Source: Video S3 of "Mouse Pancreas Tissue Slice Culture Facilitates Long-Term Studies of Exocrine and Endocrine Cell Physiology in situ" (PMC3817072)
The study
The authors cut 150 µm slices of adult mouse pancreas, keep them on membranes at the air-medium interface, and examine the exocrine (acinar) and endocrine (islet) cells over a week of culture.

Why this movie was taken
It is one of three matching recordings (day of preparation, day 4, day 7) used to examine acinar cells. This slice had been cultured for 7 days on a collagen-coated membrane in the medium the authors call optimized. It was loaded with the calcium dye Oregon Green 488 BAPTA-1 AM and perfused at 37°C; the stimulus is 10 pM caerulein, a secretagogue. The caption does not give the time of addition here (it is 60 s in Video S1). Single confocal view, optical section about 16 µm. Rainbow colours show dye fluorescence: blue low, green medium, red high calcium. The printed clock runs from 0 to 359 s over 360 frames, about 1 s per frame, although the paper states 0.5 Hz sampling (one image every 2 s). Scale bar 50 µm.

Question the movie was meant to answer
Does calcium dye fluorescence in the acinar cells of this slice change during the recording with caerulein, and if so how, when and in which parts of the field?

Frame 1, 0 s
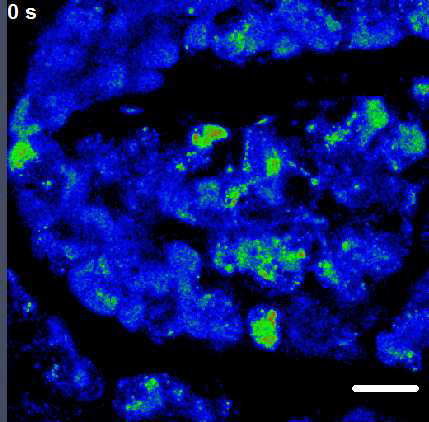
This is a slice of mouse exocrine pancreas after a week in culture, with acinar cells packed in rounded clusters and lobules separated by dark clefts. Acinar cells make digestive enzymes, store them in apical zymogen granules and release them into a small central lumen. Caerulein mimics cholecystokinin: in freshly prepared acinar cells, its receptor acts through Gq and phospholipase C to make IP3, which releases calcium from the endoplasmic reticulum, typically starting at the apical pole. Picomolar doses usually evoke repeated calcium spikes that drive exocytosis, and gap junctions can help coordinate neighbours. The recording tests whether this chain, from receptor to calcium store, still works after seven days, when cultured acinar cells may lose their differentiated character.

At the start, most cells appear to be at rest: Oregon Green BAPTA-1 fluorescence is low and fairly even across the clusters, so the tissue has taken up and retained dye. A few cells and patches, including one at the lobule's edge and several in its interior, are already much brighter. They may have raised calcium through spontaneous activity or injury, but this single-wavelength dye also brightens with heavier loading, and some may not be acinar cells. One frame cannot separate these possibilities; only changes from each cell's own baseline will show a response.

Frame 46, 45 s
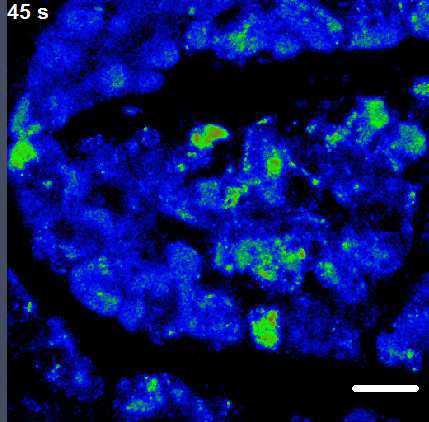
Most of the tissue stays at resting calcium, but one cell inside the large lobule fires a brief, isolated calcium transient. Its dye fluorescence is at baseline at 15 s, peaks near 20 s and is back near baseline by 30 s, while adjacent cells barely change. A rise and recovery this quick fits release from a store, probably through IP3 receptors, followed by pumping back into the endoplasmic reticulum and out of the cell; brief entry from outside could look the same. The signal does not spread visibly, so any gap-junction coupling did not recruit the neighbours this time. If caerulein arrives at 60 s, as in Video S1, this is spontaneous activity, which has been seen in about half of unstimulated acinar cells in fresh slices (PMC9165796); the addition time here is unknown.

The cells that began bright remain bright, which favours heavy dye loading or sustained high calcium. One of them, at the lobule's cleft-facing edge, still brightens slightly for about 5 s around 22 s, so it can probably move calcium. A cell in the upper cluster gives a weak, brief rise at 41 to 46 s, a possible second spontaneous event.

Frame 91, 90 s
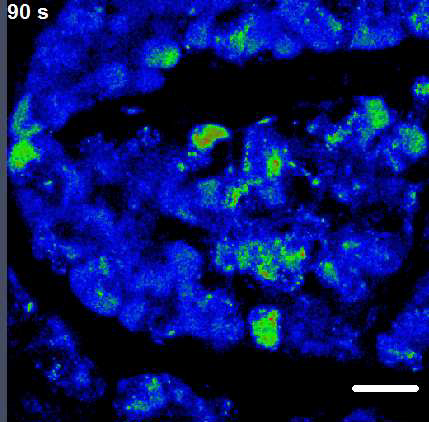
A bulge at the cleft-facing edge of the upper cluster now raises its calcium, while most of the tissue stays at rest. The rise moves across it: dye fluorescence climbs first in the inner part by about 82 to 84 s, and the adjoining part at the tip follows about 6 s later, becoming the brighter of the two by 90 s. The two parts may be two touching acinar cells or two regions of one cell, so this is either a signal passed between neighbours or release spreading within a cell. The apical pole cannot be identified. Release from the endoplasmic reticulum through IP3 receptors is the likely source.

If caerulein enters at 60 s, as in Video S1, this could be a first response after perfusion and signalling delay. One site is weak evidence, since a lobule-interior cell fired alone at about 20 s. Cells around the bulge stay flat, so nothing travels farther through the cluster. The nearby cell that rose weakly at 41 to 46 s had settled by 52 s. Most persistently bright cells hold steady or dim slightly, favouring loading or sustained calcium over spiking.

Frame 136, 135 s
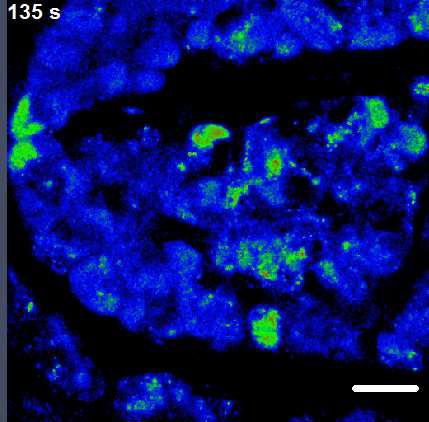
Calcium activity becomes clearly more frequent, and the lobule-interior cell that fired alone at about 20 s now fires again. Its second transient peaks near 104 s and is over by about 112 s, so its store had been refilled and could be released a second time. The bulge at the cleft edge of the upper cluster stays high until about 112 s, then declines to near baseline by 128 to 135 s, far more slowly, perhaps because IP3-driven release or calcium entry lasts longer. Between about 105 and 117 s, at least three more sites fire: two cells toward the far end of the upper cluster and one beside the persistently bright profiles in the large lobule.

At the lobule's outer edge, a small pointed profile brightens by 128 s, and the elongated profile joined to it follows about 4 s later. This order suggests calcium spreading within one cell or between coupled neighbours; independent firing is possible. Their shape leaves the cell type uncertain.

The higher event rate with scattered timing would suit picomolar caerulein acting on cells of unequal sensitivity, but spontaneous firing remains possible. Most cells stay at rest.

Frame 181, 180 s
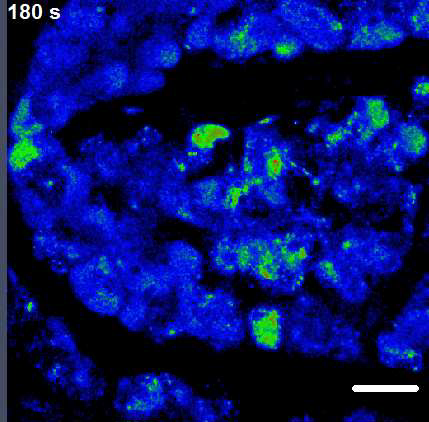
Some cells now fire repeatedly, and touching cells in the upper cluster fire one after another. The lobule-interior cell gives its third transient, peaking near 158 s, about 54 s after its second and 84 s before that. Its dye fluorescence rises quickly and fades until about 180 s, which fits a burst of store release followed by pumping, with refilling in between. Farther along the upper cluster, two adjoining cells rise at about 144 s, a third touching them at 150 to 153 s, and cells beside it at about 158 to 160 s. The spread covers only a few cells, so gap-junction messengers could be passing locally; staggered independent firing is also possible.

A cell on the cleft-facing edge jumps to high fluorescence by 142 s and recovers by 158 s, with a small simultaneous rise in its neighbour. A profile deeper in the large lobule rises modestly at 165 s, as it did near 126 s. By 180 s two more cells along the cleft have risen, one of them near the earlier sequence.

The pointed and elongated profiles have largely recovered by 150 s, while the bright profile beside them persists. No tissue-wide wave appears. Repeated spiking suits picomolar caerulein, but spontaneous activity is not excluded.

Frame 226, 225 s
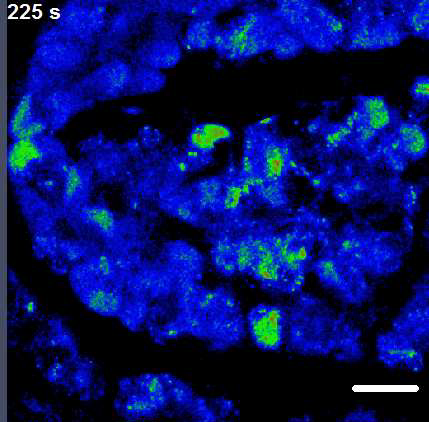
Familiar cells fire again, and calcium passes across the same cleft-edge bulge that was active at 82 to 128 s. The two cells raised at 180 s are near baseline by 188 s. Meanwhile the tip part of the bulge jumps to high dye fluorescence at about 181 to 185 s, with a sharp border against the inner part, which stays low. As the tip fades, the inner part rises at about 196 s and stays up until about 216 s. The sharp border makes two touching cells likely, and the order is the reverse of the earlier event, so neither is a fixed leader. Messengers could cross gap junctions slowly, or each cell could fire alone.

The lobule-interior cell then fires for the fourth time, peaking near 219 s and dimming at 225 s, about 62 s after its third. Another cell deeper in the lobule rises at about 218 s for at least the second time, and one roughly 35 µm from the first has risen by 224 s. Nothing visibly travels between these three.

The repeated, irregularly spaced spikes resemble acinar oscillations under weak stimulation: fresh slices at 10 pM averaged about one per 50 s (PMC9165796). Most tissue stays at rest, and caerulein is not proven as the cause.

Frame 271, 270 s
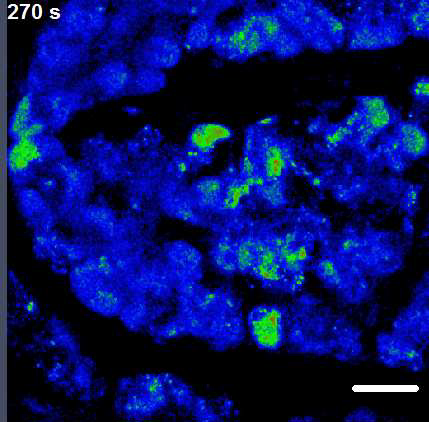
The raised cells in the large lobule clear their calcium, and after a quieter spell further cells fire, some for a second time. The neighbouring pair seen at 225 s is dimmer by 232 s and close to baseline by 240 to 248 s. Pumps into the endoplasmic reticulum and across the plasma membrane probably do this clearing, as release through IP3 receptors subsides. The lobule-interior cell, which had fired four times at intervals of 53 to 84 s, stays silent through 270 s, so its rhythm is irregular.

From about 240 to 255 s activity is sparse and weak. At 262 s one cell beside the persistently bright profiles rises sharply, then is mostly recovered by 270 s. Another, about 45 µm away, becomes modestly raised over the same seconds; it also rose near 110 s. A cell at the lobule's outer edge rises at about 260 s and decays more slowly. By 270 s an upper-cluster cell that fired near 153 s has brightened again. Nothing visibly travels between these sites, so a shared trigger is unproven.

Second events in the same cells show that their stores refill and remain releasable. Most tissue remains at rest.

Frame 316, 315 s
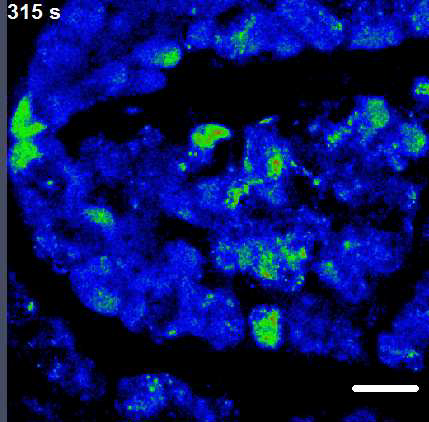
After more local activity in the upper cluster and a quiet spell, several well-separated sites raise calcium within about 2 s, and all of them have fired before. In the upper cluster, the cell raised at 270 s is followed at about 273 s by a touching cell nearer the cleft, which stays high to about 285 s and fades by 292 s. The two also rose close together at about 144 to 153 s, then with the cleft-side cell leading. As it fades, a cell farther along peaks near 289 s, its second event after 112 s, and recovers by 300 s. Little is active at 308 s.

At 313 to 315 s dye fluorescence jumps in the tip of the cleft-edge bulge (third event), the lobule-interior cell (fifth, 98 s after its fourth), another cell deeper in that lobule, and the joined pointed and elongated profiles at the lobule edge (second, about 180 s after the first). These cells have therefore kept releasable calcium stores that refill between spikes. The profiles may not be acinar cells.

The main sites lie about 90 to 130 µm apart, with resting tissue between them. That argues against a wave through gap junctions; chance coincidence or a shared stimulus remains possible.

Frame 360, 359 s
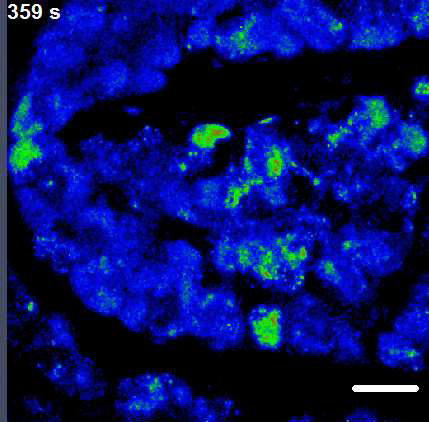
Touching cells on the upper cluster's cleft edge fire in sequence, as this bulge has done before. Its tip is raised at 314 s and the inner part follows within about 3 s; as both begin to fade, the adjacent cell rises sharply from about 326 s. All are near baseline by 344 s. Local gap-junction messengers could explain this, but the adjacent cell also fired at 142 s with no fresh rise in the bulge just before, and stayed flat after the bulge fired at 181 s, so coupling to it is unproven. No apical pole can be identified.

The lobule-interior cell recovers by about 344 s, and the pointed and elongated profiles a few seconds later. New, weaker rises continue, including upper-cluster cells at about 320 to 333 s and 345 s, so firing persists to the end.

Overall, scattered cells retain repeatable calcium signalling after a week. Onsets go from about 1 to 2 per 30 s before 90 s to 5 to 10 afterwards. That suits caerulein at 60 s with a delay, but the early spikes and unknown addition time leave causation open, and most tissue never clearly responds.

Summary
In fresh acinar cells, caerulein activates the CCK receptor, Gq and phospholipase C. The resulting IP3 releases calcium from the endoplasmic reticulum, triggering enzyme secretion, and pumps then clear the calcium. After seven days in culture, scattered cells in this slice still raise and clear calcium, many of them repeatedly. Which receptor or store they use was not tested.

One lobule-interior cell fires alone at about 20 s. From about 82 s activity becomes more frequent: first at the upper cluster's cleft edge, then elsewhere in that cluster, inside the large lobule and at its outer edge. The lobule-interior cell fires five times, at about 20, 104, 158, 219 and 317 s, and many other cells fire two or three times. Most transients rise within about 8 s and recover over 8 to 30 s. Activity lulls at about 240-255 s and 308 s, then several distant sites rise together at 313-315 s. By 359 s these have recovered. Most tissue stays at rest.

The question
The movie answers this partly. Dye fluorescence does change, as brief, mostly asynchronous, often repeated transients in a minority of cells, without a tissue-wide rise, plateau or wave. About one sixth of the tissue area ever responds clearly, in the upper cluster and the large lobule. Onsets number 1 to 2 per 30 s up to 90 s and 5 to 10 afterwards. In Video S1, with fresh tissue and caerulein at 60 s, events likewise become frequent from about 90 s, and other fresh slices at 10 pM oscillated at about one event per 50 s after a 90-120 s delay (PMC9165796). The match makes a caerulein response likely but does not prove it: the addition time is unknown here, the most active cell already fired at 20 s, and there is no unstimulated control or receptor blocker.

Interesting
Touching upper-cluster cells often fire in sequence. Two adjoining parts of the cleft-edge bulge do so at 82-90, 181-200 and 314-317 s, with the inner part leading the first time and the tip the other two. A few cells farther along do so at 144-160 s. Messengers may pass through gap junctions, but a cell next to the bulge follows it only once; confidence is moderate for local linkage, low for mechanism. Faster imaging with carbenoxolone and an apical marker would test coupling and polarity.

The joined pointed and elongated lobule-edge profiles rise at 128-132 s and again at 313-315 s, returning to baseline by about 346 s. They may be stellate, ductal or reshaped acinar cells. I am confident they respond twice, but unsure of their identity; staining the same slice for amylase, CK19 and desmin would help.

Most persistently bright cells stay flat or dim slowly, but one at the lobule's cleft edge adds small pulses of about 5 s, the first at 22 s, so it is not simply a dead, dye-filled cell. The others may be injured, heavily loaded or holding dye in organelles. Propidium iodide, ratiometric dye and ionomycin calibration could separate these.

